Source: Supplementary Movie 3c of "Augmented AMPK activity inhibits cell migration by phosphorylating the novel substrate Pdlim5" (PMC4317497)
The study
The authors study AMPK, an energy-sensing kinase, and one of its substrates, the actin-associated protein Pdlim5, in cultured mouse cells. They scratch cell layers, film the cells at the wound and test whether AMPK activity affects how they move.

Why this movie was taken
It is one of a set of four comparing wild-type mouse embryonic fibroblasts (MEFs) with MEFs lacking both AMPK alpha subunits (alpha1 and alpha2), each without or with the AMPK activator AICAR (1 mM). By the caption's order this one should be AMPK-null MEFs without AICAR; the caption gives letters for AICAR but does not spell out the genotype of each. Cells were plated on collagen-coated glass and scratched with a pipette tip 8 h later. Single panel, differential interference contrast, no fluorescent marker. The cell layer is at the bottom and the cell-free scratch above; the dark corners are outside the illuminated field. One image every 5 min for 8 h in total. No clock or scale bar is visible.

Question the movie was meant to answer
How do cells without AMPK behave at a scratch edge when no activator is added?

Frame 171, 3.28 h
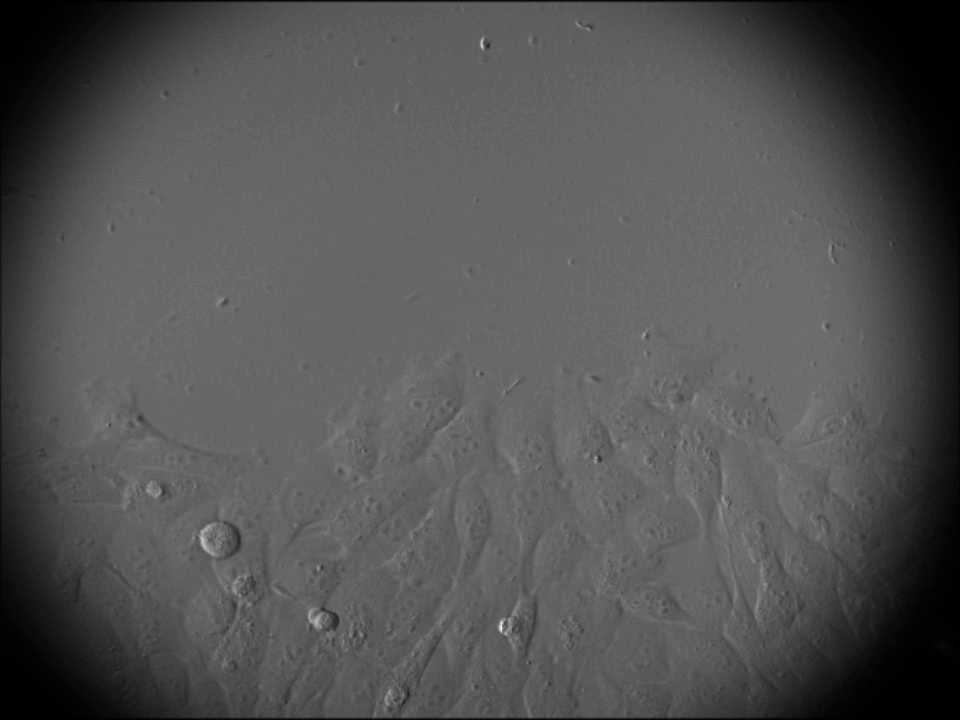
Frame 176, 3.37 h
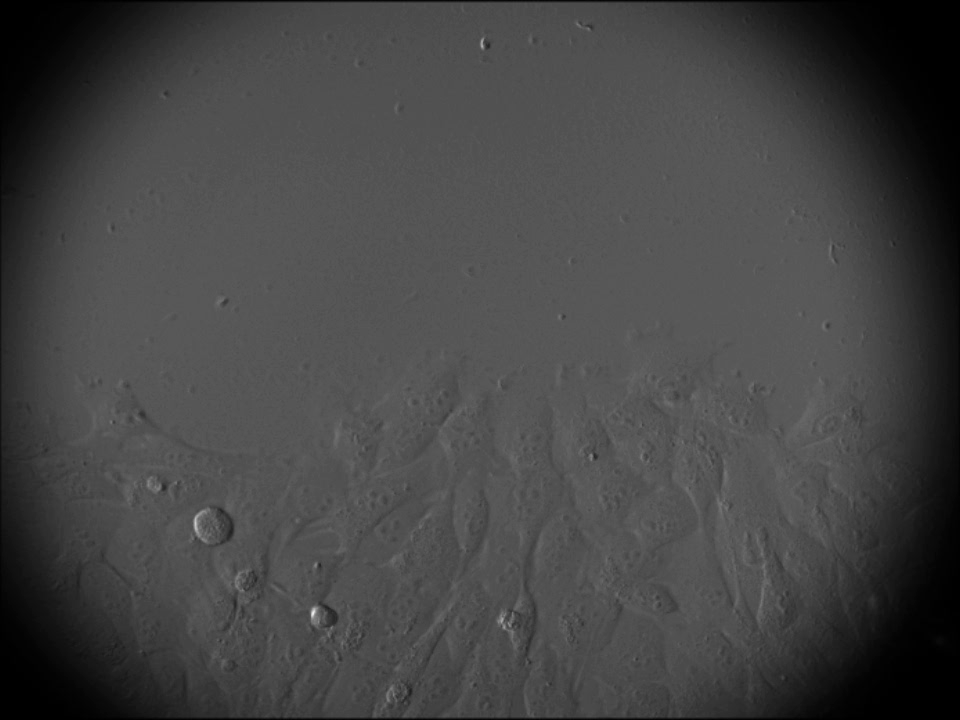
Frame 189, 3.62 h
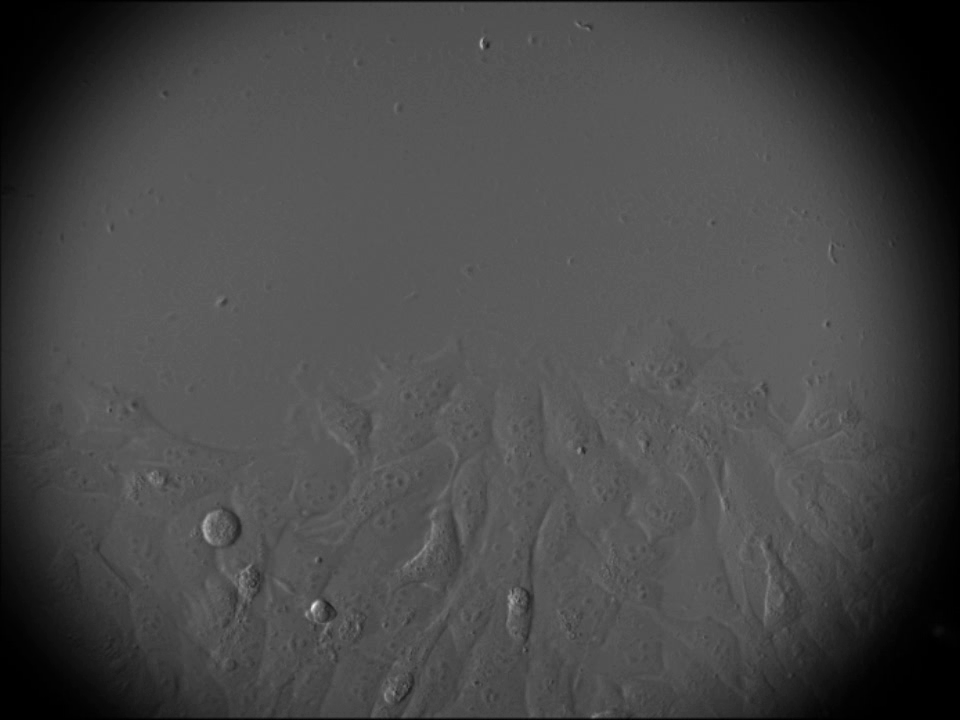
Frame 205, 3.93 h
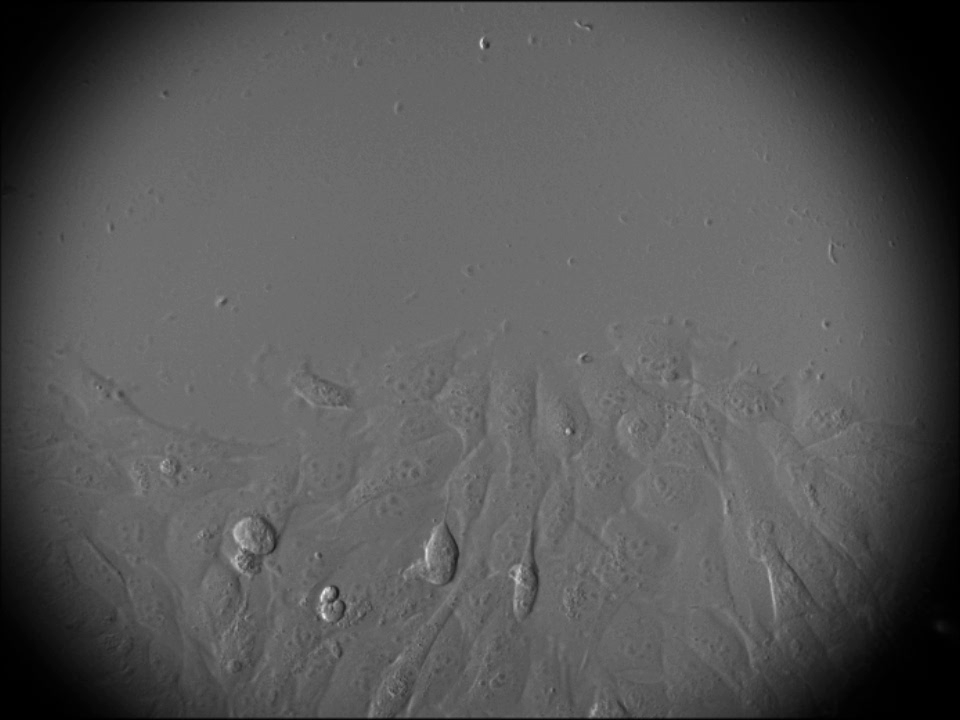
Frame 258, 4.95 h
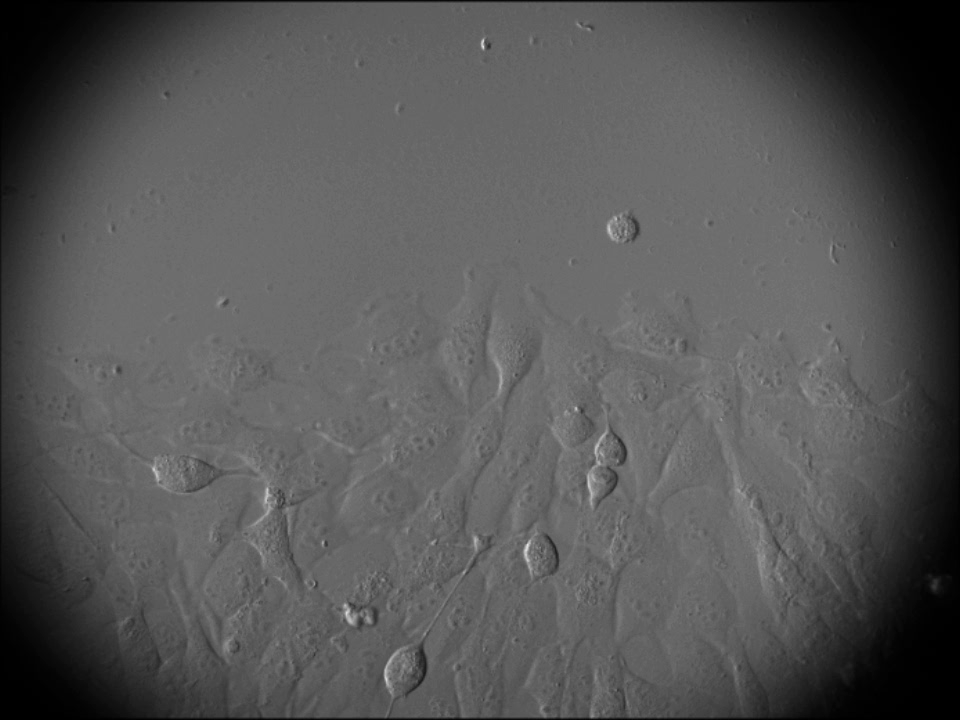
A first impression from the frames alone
Two very long mitotic roundings both end in doubtful cytokinesis. Seen: each cell stays a smooth sphere for well over an hour, while other cells in the field split within roughly 20 min of rounding. After late cleavage, the first pair resembles one continuous sheet by 4.95 h, and the second is lobed and tightly pressed at 8.00 h. Known: an unsatisfied spindle checkpoint prolongs rounding, and tetraploid or multipolar cells often cleave poorly. Inference: these may be cells with abnormal spindles or extra chromosomes. A role for AMPK loss is possible but untested. Long delay followed by poor separation in both cells is more informative than either event alone.

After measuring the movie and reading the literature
Two dividing cells stay round unusually long
In a film of mouse cells labelled as lacking the energy sensor AMPK, 2 of about 13 dividing cells stayed round roughly four to five times longer than the typical neighbour and then pinched in two, but 1 similarly slow cell in a film labelled as normal cells plus activator, and daughters whose fate cannot be read, mean that neither AMPK loss nor failed division is shown.

What is not shown comes first. The films carry no DNA, spindle or membrane label, so abnormal spindles, ploidy, checkpoint activity and AMPK dependence could not be tested. The one available test, the other three films, gave no excess in null cells.

What is seen: 2 of about 13 scorable mitoses in this movie are long. The first is a flat cell at the left of the layer until image 25, a smooth sphere from image 28 to 41, and two lobes at image 43. The second rounds at image 56-57 and furrows at image 69. That is 15-16 and 12-13 images, against 2-5 (median about 3) for some eleven other divisions; one slow front cell took about 7. The file holds only 73 distinct images, so the delays are 75-80 and 60-65 min at 5 min per image, or 100-107 and 80-87 if the film spans 8 h. The ranking does not depend on this.

Poor separation is shown in 0 of 2. Both cells furrow fully. The first pair then spreads where I cannot find a boundary, unlike one normal-duration pair, but it overlaps neighbours and I cannot count nuclei. The second pair divides on a tilt and the film ends three images later. Odd endings also follow short mitoses: a cell in movie 3d and a wild-type pair in 3a that stays round and pressed together. This weakens the link between delay and outcome.

The round cells measure 42-43 pixels, like the single usable neighbour at 42, which argues weakly against tetraploidy.

On genotype: in the film assigned by caption order to wild-type cells with AICAR, 1 of about 10 cells is round for at least nine images before furrowing. None of about 9 is long in the second null film or in untreated wild type. Pooled, 2 of about 22 null and at least 1 of about 19 wild-type: too few, and one field each, to claim or exclude an effect.

The source paper used these films for migration only; Fig. 4 plots speed and direction, and text and supplement searches found nothing on division. Nearest opened paper: PMC7216113, where AMPKalpha1-null MEFs have extra centrosomes, multipolar spindles and aneuploidy. What is left as new is two timed delays without a known cause.

My reading: two real, sporadic mitotic delays of a known kind (about 65%), outcome unresolved, AMPK role untested.

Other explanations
(1) AMPK loss raises the rate of abnormal spindles, causing delay and poor separation. About 15%. For: AMPKalpha1-null MEFs show centrosome amplification, multipolar spindles and aneuploidy (PMC7216113); untreated null 2 of about 13 vs untreated WT 0 of about 9. Against: 0 of about 9 in the second null film, at least 1 of about 19 in WT films; both cells furrow into two lobes, not three or more.
(2) Tetraploid cells as the full explanation. About 7%. Against: round diameter equals that of neighbour B (42-43 vs 42.3 px); doubled volume would predict about 53 px (arithmetic inference). Only one comparator, so weak.
(3) Local mechanical or contact effect. About 10%. For: both cells sit as spheres among crowded neighbours; a granular body presses on cell 1 from im35 and stays by its upper daughter; the cell 2 division is tilted. Against: cell 1 was already round for about 7 images when touched.
(4) Dying round cells. Under 3%; excluded by furrowing. A cell in movie 3d, round for about 12 images, shrinks without dividing, showing what that rival looks like.
(5) Phototoxicity or culture stress: not excluded, but neighbours divide quickly at the same times.
Against the proposed link between delay and poor separation: the 3d cell at lower left cleaves after only about 5 images (im49-54), yet its lobes press together again at im56-57 and a round part persists to about im62; and in WT movie 3a a left-edge pair stays round and pressed together from im21 to at least im29 after a 5-6 image mitosis. Odd endings therefore occur without long delay and in WT.

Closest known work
Nearest paper opened: PMC7216113. AMPKalpha1-null MEFs have more aneuploidy, lagging chromosomes, extra centrosomes and multipolar spindles through PLK4. Same: AMPK-deficient MEFs and abnormal mitosis. Differs: alpha1 single null; the results I read are stains and chromosome counts, and my keyword search found no mitotic duration or time-lapse. Left as new: only two timed long mitoses in one double-null film, without cause.
PMC5895576 (abstract only): loss of yeast Snf1/AMPK delays metaphase to anaphase. Differs: budding yeast.
PMC3208627 (abstract only): live imaging of tetraploid human and mouse cells, more multipolar mitosis when p53 is lost. Differs: ploidy known there.
PMC10257419 (abstract only): tetraploid cells have longer mitosis, under CENP-E inhibition. Differs: drug, human cells.
PMC11296703 (abstract only): checkpoint-dependent delay in cells without centrosomes. Differs: cause known.
I found no report of rounding-to-cleavage times in AMPKalpha1/alpha2 double-null MEFs in 6 searches.

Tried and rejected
An automatic round-cell detector was far too permissive (366 tracks in the main movie) and is not used; mitoses were scored by eye on half-size whole-movie sheets, with enlarged strips for selected cells only, so control-movie counts are approximate. Diameter segmentation failed on cells A, H, B im13 and the movie 3d cell and is unreliable for E and the long 3b cell; those values are not used. Counting nuclei in the cell 1 progeny by band-pass filtering was inconclusive. Tripolar division of cell 2 was considered from the lobed last image: im69 shows two lobes, and the later shape fits one out-of-focus daughter coming into focus, but a third lobe is not fully excluded. A raised cell that never furrows in movie 3b (im50-72) and dying cells in 3d were not counted as mitoses.

